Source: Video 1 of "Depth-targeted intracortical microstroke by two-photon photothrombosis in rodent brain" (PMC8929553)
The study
The authors work on blood vessels in the cortex of living, anaesthetised adult C57BL/6 mice, viewed through a cranial window over somatosensory cortex. They test whether two-photon excitation of a photosensitizer, rose bengal, which produces reactive oxygen species when excited, can be used to act on one chosen vessel.

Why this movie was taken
It is an example of the basic procedure on a single vessel. FITC-150k dextran and rose bengal were both injected into the blood. The lumen is scanned repeatedly at 720 nm, so the same light irradiates and images the vessel. Green channel (525/50 nm) is for FITC and red channel (607/70 nm) for rose bengal, shown merged; overlap looks yellow-orange. Single panel, one focal plane, probably 30 to 50 µm below the pia at 31 mW (not stated for this file). Printed clock runs 0 to 41.5 s; scanning was at 30 to 60 Hz, but the movie shows about 10 distinct images per second. Scale bar 10 µm.

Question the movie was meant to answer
What, if anything, happens to the blood flow, the contents and the fluorescence of the vessel during scanning, and when?

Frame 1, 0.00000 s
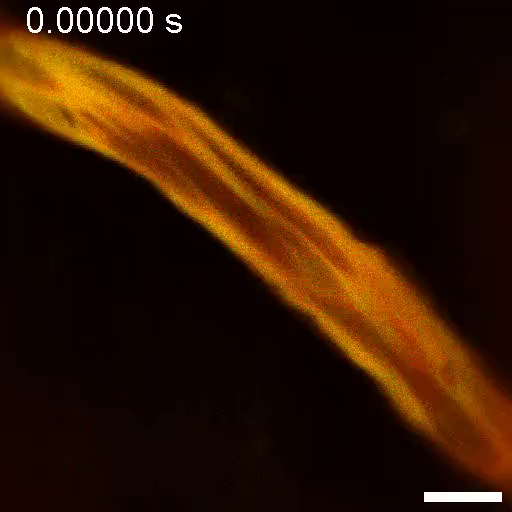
This is a cortical microvessel about 11 to 13 µm across, wider than a typical capillary and probably a small arteriole or venule, although nothing here labels its wall. A thin endothelium encloses plasma, red cells, platelets and occasional leukocytes. Normally the endothelium keeps platelets quiet and, through the blood-brain barrier, holds large solutes in the blood. FITC-dextran marks the plasma. Rose bengal travels with it, in other work largely bound to albumin. Exciting rose bengal should generate reactive oxygen species, mainly singlet oxygen, which act very close to where they form. In other photothrombosis work this injures endothelium and activates platelets, so the experiment asks whether scanning one lumen can disturb that vessel alone.

At the start the lumen appears open and perfused. Both dyes fill it to its edges, and the surrounding tissue is dark, so no leak is evident. Red cells exclude the dyes, and their passage during image acquisition probably draws out the long dim streaks parallel to the vessel axis. The brighter margins fit a plasma-rich layer beside the wall, with red cells concentrated nearer the core. No stationary aggregate is obvious, but one frame cannot establish flow speed or direction, or rule out a small adherent cell.

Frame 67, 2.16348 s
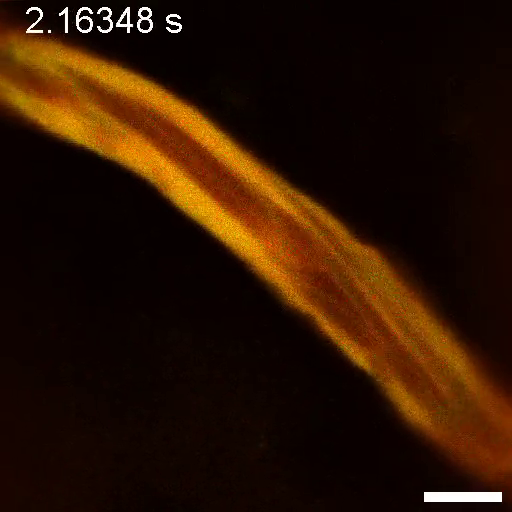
Blood is still flowing through the vessel after about two seconds of scanning. The red-cell shadows take up a new arrangement in every image, alternating between short, packed patches and long streaks, and none stays against the wall. This settles what the first frame could not: the cells are moving, although too fast between images to give speed or direction. The switch between patches and streaks may reflect heartbeat-driven changes in speed, or simply how the scan catches passing cells. The dark core with wide plasma margins now is probably one such passing arrangement.

At 0.39 s an elongated body enriched in rose bengal relative to FITC-dextran appears in the lumen, and it is gone from the next image. Others pass at 1.87 and 2.07 s. They are probably circulating cells, perhaps leukocytes, that have taken up or bound the dye, and the first comes so early that it is unlikely to be a product of the irradiation.

Excited rose bengal is presumably already producing reactive oxygen species, but the lumen keeps its width, no dye leaks out, and no aggregate has formed. Any endothelial or platelet response is still below what these dyes reveal.

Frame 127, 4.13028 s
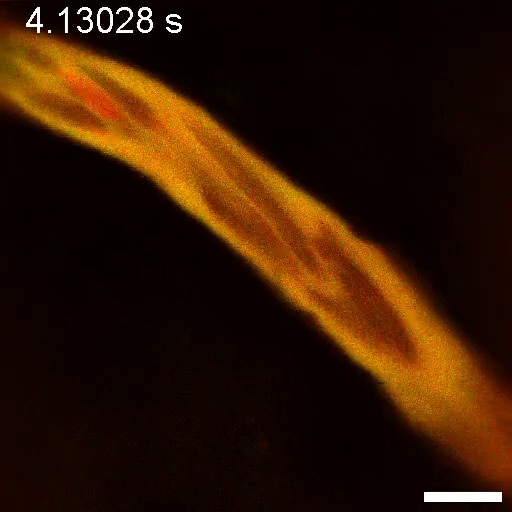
Blood still moves freely after about four seconds of scanning. Red-cell shadows rearrange between images, and even the densest group, which nearly fills the mid-vessel core at 3.84 s, has dispersed or moved on by 4.13 s, so it was passing traffic rather than a plug.

Bodies rich in rose bengal but poor in FITC-dextran keep passing, at 2.36, 2.85, 3.15, 3.64 and 4.13 s, at different places in the lumen. None stays put, so they are circulating rather than adherent. The current one is roughly 9 µm long and 2 to 3 µm wide, probably stretched by motion. That weakens my leukocyte suggestion: a subset of red cells that bind or have taken up rose bengal, or small platelet clusters, fit as well. They have passed about twice a second since the first half-second of scanning, so they look like a regular part of the blood rather than a product of irradiation.

The endothelium still retains both dyes, and the lumen keeps its width. Any oxidative injury has not yet visibly altered flow or barrier.

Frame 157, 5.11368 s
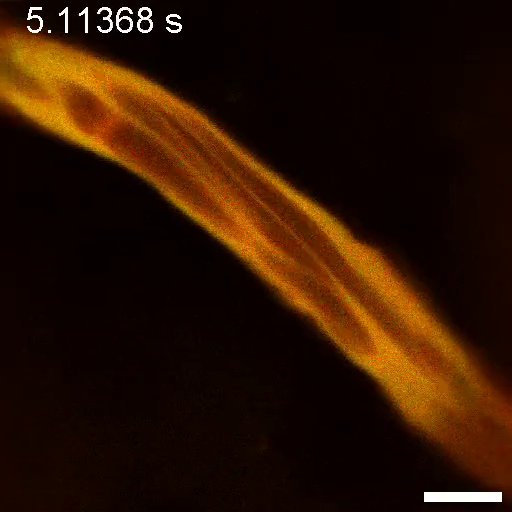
Flow continues unobstructed through the fifth second. The red cells form a new pattern in every image, from a dense mid-vessel group at 4.62 s to long streaks at 4.82 s, and no shadow holds its place. They now run in two or three parallel files separated by thin threads of plasma, with a rounded shadow about 5 µm across, close to the size of one mouse red cell, near one end. Cells file past each other like this only where the lumen is wider than a capillary, and clear plasma still lines both walls.

The rose bengal-rich body seen at 4.13 s is gone by 4.32 s. Another lies nearer the wall at 4.43 s and is absent at 4.62 s, and only a faint patch between red cells is present now. These bodies are therefore still transient, with no sign of accumulation or lasting adhesion.

The lumen keeps its width and the tissue stays dark, so the endothelial barrier still holds. Oxidative damage may be building up, but neither dye shows it yet.

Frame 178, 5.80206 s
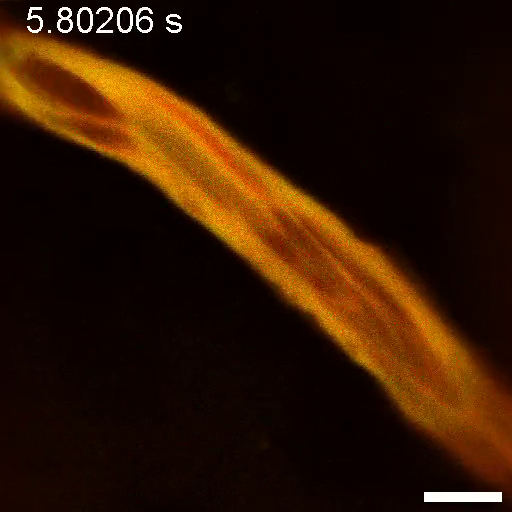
Flow remains brisk, and the red cells rearrange in every image. Their local density swings within about a tenth of a second: a long, dense train fills much of the core at 5.31 s, mid-vessel is fairly plasma-rich by 5.61 s, cells crowd it again at 5.70 s, and now a plasma gap separates a compact group upstream or downstream from streaked cells at the other end. Such uneven spacing is ordinary in microvessels and does not by itself suggest slowing.

Another rose bengal-rich body appears in that gap, near one wall, about 17 µm long and 2 µm wide. It was absent at 5.70 s, and a thin band of plasma seems to separate it from the wall. It is probably a small passing cell or platelet cluster drawn out by motion during the scan, though one image cannot exclude brief contact with the endothelium.

The lumen keeps its width and neither dye leaks, so the barrier still looks intact.

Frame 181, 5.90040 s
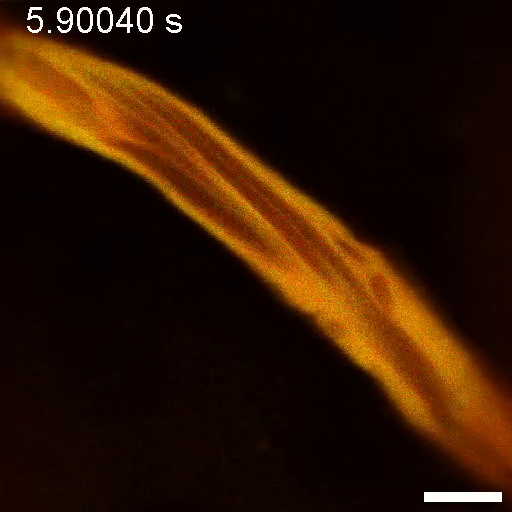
Blood keeps flowing. Within a tenth of a second, the plasma gap has been replaced by two long files of red cells separated by a thread of plasma, and the compact group near one end has moved on or dispersed. The red cells now run closer to both walls there, narrowing the plasma margins without narrowing the lumen. The rose bengal-rich body seen near the wall has gone, so any contact it made with the endothelium was brief.

A new small body, roughly 3 by 4 µm, lies near the same wall farther along the vessel. It excludes FITC-dextran more than rose bengal and looks compact while its neighbours are drawn into streaks. It may be moving slowly beside the wall, as a platelet cluster or a red cell would if it were rolling or briefly tethered. One image cannot show adhesion, so whether it stays is the test. The tissue remains dark, so no leak is evident.

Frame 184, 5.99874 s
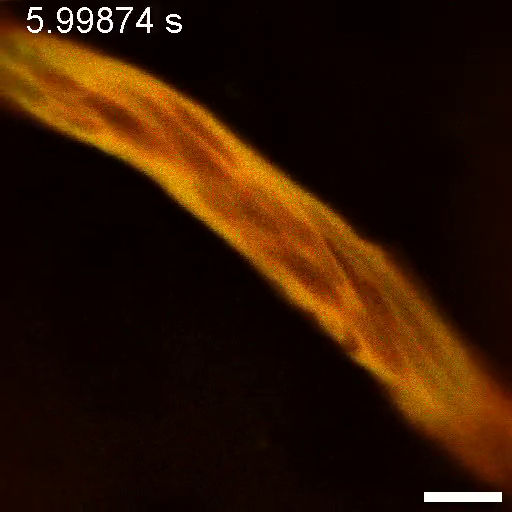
The red cells have regrouped again, so flow continues at about six seconds. The two long files of a tenth of a second ago have given way to shorter, staggered groups along the core, and the plasma margins in mid-vessel have widened. The lumen itself has not, so the cells have shifted inward rather than the wall moving.

The compact body beside the wall does not persist in recognisable form. A longer, streaked shadow now crosses that spot, as passing red cells would, which weakens the idea of a tethered platelet cluster, although an overlying cell could hide a small one. A dark indentation about 2 µm across now lies at the opposite wall. It could be a platelet or the edge of a red cell skimming the endothelium, and a single image cannot show that it is attached.

Both dyes remain inside the vessel, so neither barrier failure nor lasting thrombus is visible yet, whatever oxidative stress is building.

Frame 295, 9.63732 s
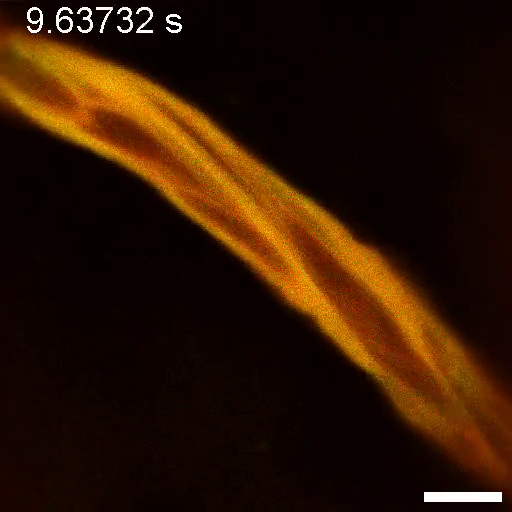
Blood still flows freely after nearly ten seconds of scanning. Red cells form a new arrangement in every image, and the dark indentation at the wall is gone by 6.59 s, so it was a passing cell or a brief contact rather than the start of a lasting thrombus. The cells now run in two staggered files divided by an oblique thread of plasma, one of them a dense train about 30 µm long. Shadows look somewhat more compact from 8.46 s, which could mean slower flow, but passing clusters have looked like this before and no cell can be followed from one image to the next.

Rose bengal-rich bodies keep passing, including one at 7.18 s and, in three successive images from 8.85 to 9.05 s, others at different places along the vessel. None is left at 9.15 s. The 7.18 and 9.05 s bodies are broader than most earlier ones, which makes dye-laden leukocytes plausible again, though platelet clusters still fit.

The lumen keeps its width and the tissue stays dark, so any oxidative injury remains below what flow or dye retention shows.

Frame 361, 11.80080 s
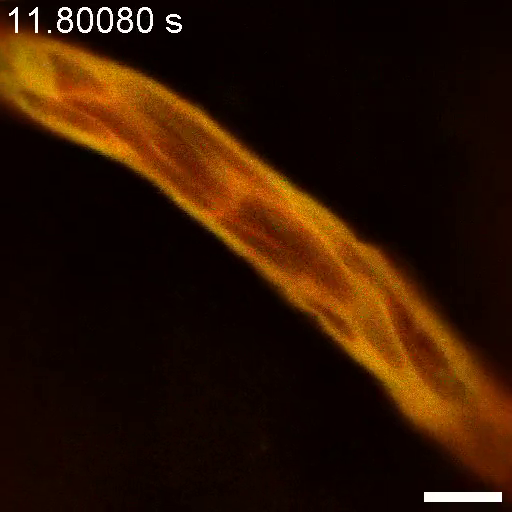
Blood still flows through the open lumen after nearly twelve seconds of scanning. Red cells regroup in every sampled image, and their spread across the vessel varies: at 11.11 s they crowd toward one side, leaving a broad plasma band along the other, while now two dense groups fill much of the core, separated by a narrow plasma gap. Long streaks at 11.11 and 11.41 s weaken my suggestion of slowing, because the more compact shadows have not become a lasting trend.

A rose bengal-rich body about 16 µm long and 4 to 5 µm wide appears at 10.72 s and is gone by 11.11 s. It resembles the two broader ones before it, so these are still passing cells or clusters, not a growing deposit.

A small dark body, roughly 5 by 2 µm, now lies beside one wall. It was not evident at 11.41 s and could be a red cell seen edge-on or a platelet cluster; only persistence would indicate adhesion. No dye leak is visible, so the barrier still appears to hold.

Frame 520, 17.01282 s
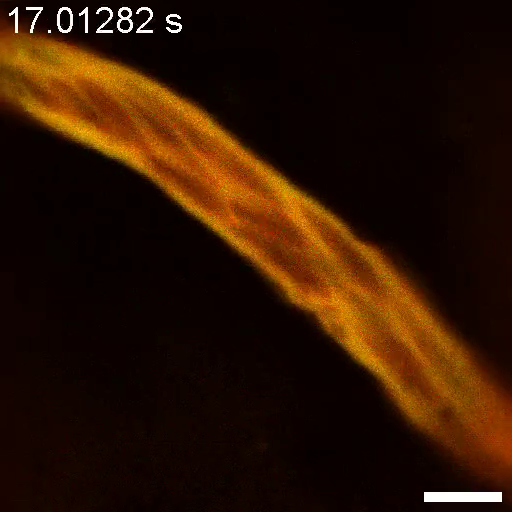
Blood still flows freely after seventeen seconds of scanning, but the first small bodies are now lingering at the wall. Through most of the interval red cells form a new arrangement in every image, from long parallel files at 13.57 s to several staggered files now, so there is no plug. The dark body beside the wall at 11.80 s was gone in the next image and was a passing cell.

From about 16 s the picture changes beside that same wall. A body about 2 µm across near the vessel's out-of-focus end sits within about 1 µm of the same place in most images from 16.52 s to now, while streaked red cells rush past it. In mid-vessel a second small body creeps along the wall by a few micrometres between 16.2 and 16.8 s. Cells this small that hold or creep against fast flow must be touching the endothelium. They fit platelets that have become sticky, although nothing labels platelets, and a deformed red cell is not excluded.

Rose bengal-rich bodies recur as before, about two a second, for example at 13.47, 15.44 and 16.72 s, so they have become neither commoner nor adherent. The lumen keeps its width and no dye leaks out.

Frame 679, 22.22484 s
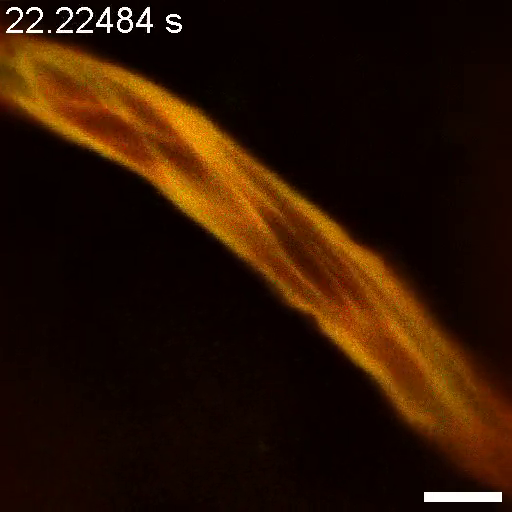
Small cells now gather and roll along one wall, then leave, while blood in the core still flows freely. The spot seen at 17.01 s holds to about 17.3 s. From 17.4 s several compact dark bodies, about 2 to 4 µm each, line the same wall from mid-vessel toward the out-of-focus end. They can be followed from image to image as they slide toward that end at roughly 5 to 10 µm per second, some of them bunching into a cluster about 10 µm long by 19 s. Streaked red cells beside them are replaced completely between images, so the wall bodies move far more slowly than the blood. Their steady one-way travel gives the flow direction: downstream is toward the out-of-focus end.

Slow rolling of this kind fits platelets that oxidative injury has made sticky, forming and breaking bonds with the endothelium, though slow or deformed red cells fit too. The group rolls out of clear view at the downstream end by about 21 s and plasma again lines the wall. Adhesion here was therefore too weak to hold, but the cluster was carried on rather than seen to break up.

Rose bengal-rich bodies still pass, for example at 17.80, 18.78 and 18.98 s. Lumen width holds and no leak is visible.

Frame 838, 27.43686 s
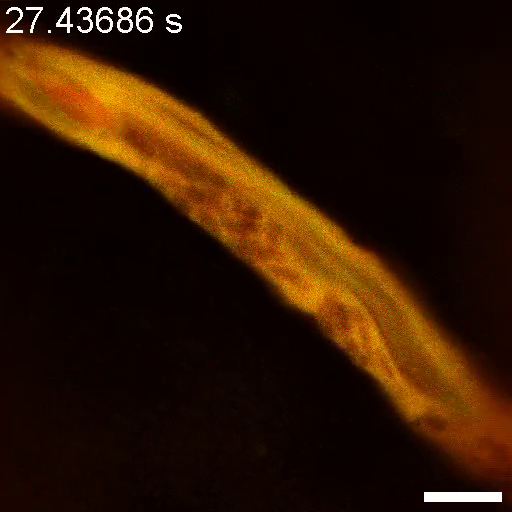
Cells are now gathering along one wall, the clearest change so far, and probably the start of a platelet-rich thrombus. Through 25.2 s streaked red cells still ran past both walls. From about 25.4 s compact dark bodies appear beside the wall that carried the earlier rolling group, near both ends of the vessel. The upstream cluster slides about 20 µm downstream in its first second, gathers further bodies that appear along mid-vessel from 26.25 s, and brakes to under 10 µm per second as it thickens. A smaller group near the downstream end stops and holds its place from about 26.3 s. Now a granular mass 25 to 30 µm long reaches roughly halfway across the lumen, with a separate clump that has been sliding ahead of it since about 27.1 s.

Grains 2 to 4 µm across fit activated platelets binding oxidatively injured endothelium and one another, perhaps with trapped red cells. Moving while slowing suggests that bonds form faster than flow can break them, where the group that rolled through from 17 to 21 s could not hold. Streaks beside the opposite wall show that flow continues there.

Rose bengal-rich bodies pass at 24.88 and 24.98 s, and another is present now. Neither visible leak nor lumen narrowing accompanies the adhesion.

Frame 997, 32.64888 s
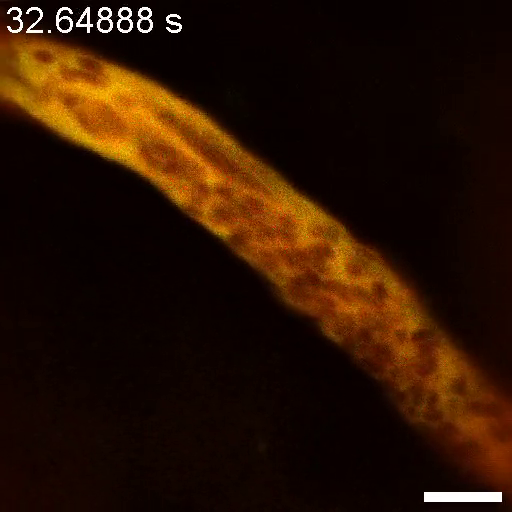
The aggregate has grown to fill most of the lumen, and flow is failing. It is not fixed: the whole mass slides downstream along the wall and brakes, from about 5 µm per second at 27.5 s to 2 µm per second at 31.5 s and about 1 µm per second now. The separate clump and the small group parked near the downstream end are both swept away by about 27.9 s, so adhesion was still partly reversible. Behind them the mass keeps growing, and its leading edge advances some 25 µm to the downstream end between 28 and 31 s. Streaked red cells squeeze past along the opposite wall until that channel narrows, and now compact shadows reach nearly wall to wall.

The opposite wall has become sticky too. From about 30.3 s small bodies and a clump lodge there near the upstream end and barely move, while cells in the core beside them are still replaced between images. Those core cells look less streaked from about 31.6 s, as expected if obstruction slows the whole column. Grains of 2 to 3 µm fit platelets recruiting more platelets, while larger shadows are probably trapped red cells.

The mass shows no rose bengal enrichment beyond what its dimness explains. The lumen has not constricted and no leak is visible, so obstruction comes from within.

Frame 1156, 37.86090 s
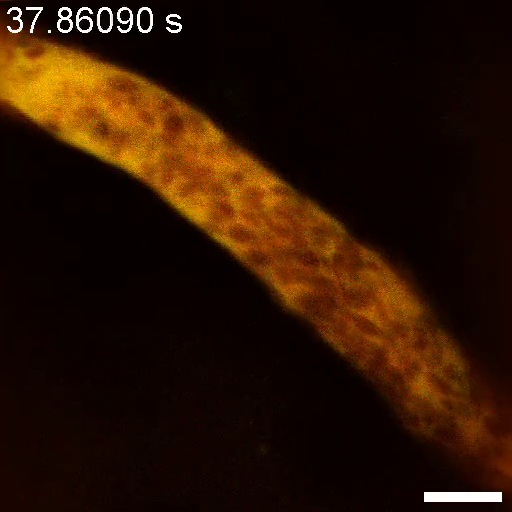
Flow has fallen to near-stasis, and the obstruction now looks like a clogged column of cells rather than only a wall-bound thrombus. The last streaked red cells beside the opposite wall give way to mostly compact shadows by 33.53 s, and from mid-vessel downstream cells pack nearly wall to wall. The column still creeps downstream, at about 1 to 2 µm per second at 33 to 35 s, and by 36.5 s its downstream half moves at less than about 0.7 µm per second. The channel along the opposite wall is the last part to stop changing, at about 35 to 36 s. Nearer the upstream end, two dark bodies hold their places to within about 1 µm, one from 35.30 s and the other from 36.09 s, but looser cells around them are still replaced between images.

A rose bengal-rich body near the upstream wall drifts only about 5 µm in the second after 33.4 s, slow enough to show its true size, 2 to 3 µm. That is nearer a platelet or small platelet cluster than a leukocyte, so much of the length of earlier ones was motion.

Grains probably include activated platelets, with red cells trapped among them. Plasma is clearer at the upstream end, perhaps because cells now enter other branches. The lumen stays wide and no leak is visible, so neither constriction nor gross barrier failure explains the stoppage.

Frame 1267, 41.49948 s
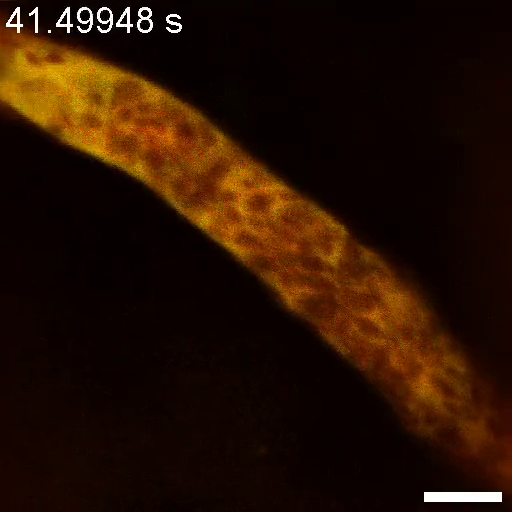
The occlusion has consolidated into a plug of packed cells about 65 µm long, reaching from near the upstream end to beyond the in-focus part of the vessel, and flow through the imaged plane has essentially stopped. From mid-vessel downstream, many shadows and the plasma gaps between them stay within about 1 µm of their positions over 3.6 s. By 38.45 s the plug has a sharper edge against the plasma-rich lumen. A dark cell inside that edge creeps nearly 2 µm downstream into the packed region, suggesting that blood pressure from the upstream side is compacting the column.

In that plasma-rich end, loose cells still appear and vanish between images, perhaps eddying or entering a branch out of view. Two bodies 2 to 3 µm across lodge beside the wall and keep their places from 39.04 s, consistent with adherent platelets. A rose bengal-rich body about 3 by 2 µm appears there at 41.11 s, again platelet-sized.

Plasma there looks brighter and more weighted to FITC-dextran, but this mostly follows from fewer cells diluting it. At equal FITC-dextran brightness the rose bengal signal there is within about 5% of its starting level, so marked bleaching is not supported. The unchanged width and dark tissue still point to plugging from within, probably by platelets and trapped red cells, rather than constriction or gross leakage.

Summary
Plasma carries FITC-dextran and rose bengal through this cortical microvessel, while red cells, which exclude the dyes, pass as shadows. Excited rose bengal probably produces singlet oxygen that injures endothelium and activates platelets, as in other photothrombosis work; none of these steps is labelled here. Until about 16 s, red cells regroup in every image, so blood flows freely and nothing stays attached. At about 16 to 17 s the first small bodies hold or creep at one wall. From 17.4 s a group rolls along it at roughly 5 to 10 µm per second and leaves at the out-of-focus end, which is downstream, by about 21 s. A second group appears from 25.4 s and becomes a granular mass reaching halfway across the lumen by 27.44 s, with flow continuing beside it. The mass slides downstream as it grows, braking from about 9 to 1 µm per second between 26.6 and 32.6 s. The opposite wall also catches cells from 30.3 s. The remaining channel fails between about 30 and 36 s, and flow is near stasis by 37.86 s. At 41.50 s, packed cells hold their places in a plug about 65 µm long. The lumen never visibly constricts and no dye leaks.

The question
The movie answers this clearly for flow and partly for contents and fluorescence. Flow is unobstructed for about 25 s, becomes confined beside an adherent mass (27.44 s), fails from about 30 s, and has essentially stopped in this plane by 41.50 s. The contents change from streaming red cells (0, 5.80, 9.64 s) to a fixed plug (41.50 s), probably platelets with trapped red cells, though neither is identified. Fluorescence becomes patchy and dimmer in the plug as cells displace plasma, and brighter in the plasma-rich upstream end. The balance of the two dyes hardly changes at equal brightness. No gross leak is visible. Without a scan lacking rose bengal or an unscanned neighbour, this movie alone cannot prove the cause or selectivity.

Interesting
First, bodies rich in rose bengal but poor in FITC-dextran pass from 0.39 s, at a roughly steady one to two per second until about 20 s, so irradiation is unlikely to produce them. Most look up to 16 µm long in fast flow, but those caught when flow has nearly stopped (33.5, 41.1 s) are only 2 to 3 µm, which favours platelets or small platelet clusters for at least some. Their presence is fairly certain, their identity is not. Labelling platelets (anti-GPIb) and leukocytes (anti-CD45), with faster imaging, would test this.

Second, adhesion begins as rolling: the first group rolls out of view, while the second brakes along the same wall and occludes within about 10 s. This could mean a threshold at which bonds form faster than shear breaks them. I am confident in the sequence, less in the threshold. Platelets are not the only candidate: after two-photon rose bengal excitation of capillaries, others found little platelet aggregation at 4 h and suggested neutrophil plugging (PMC10581236). Stopping the scan at 18, 26 or 30 s, with or without platelet blockade, would test it.

Third, the wall bodies report flow direction and the growing mass moves with it, so the plug is assembled while sliding rather than built up at one fixed site. This is visible, but whether the plug grows mainly by capture from passing blood or by cells piling up against a downstream jam is open. Labelled platelets and a wider field would distinguish these.

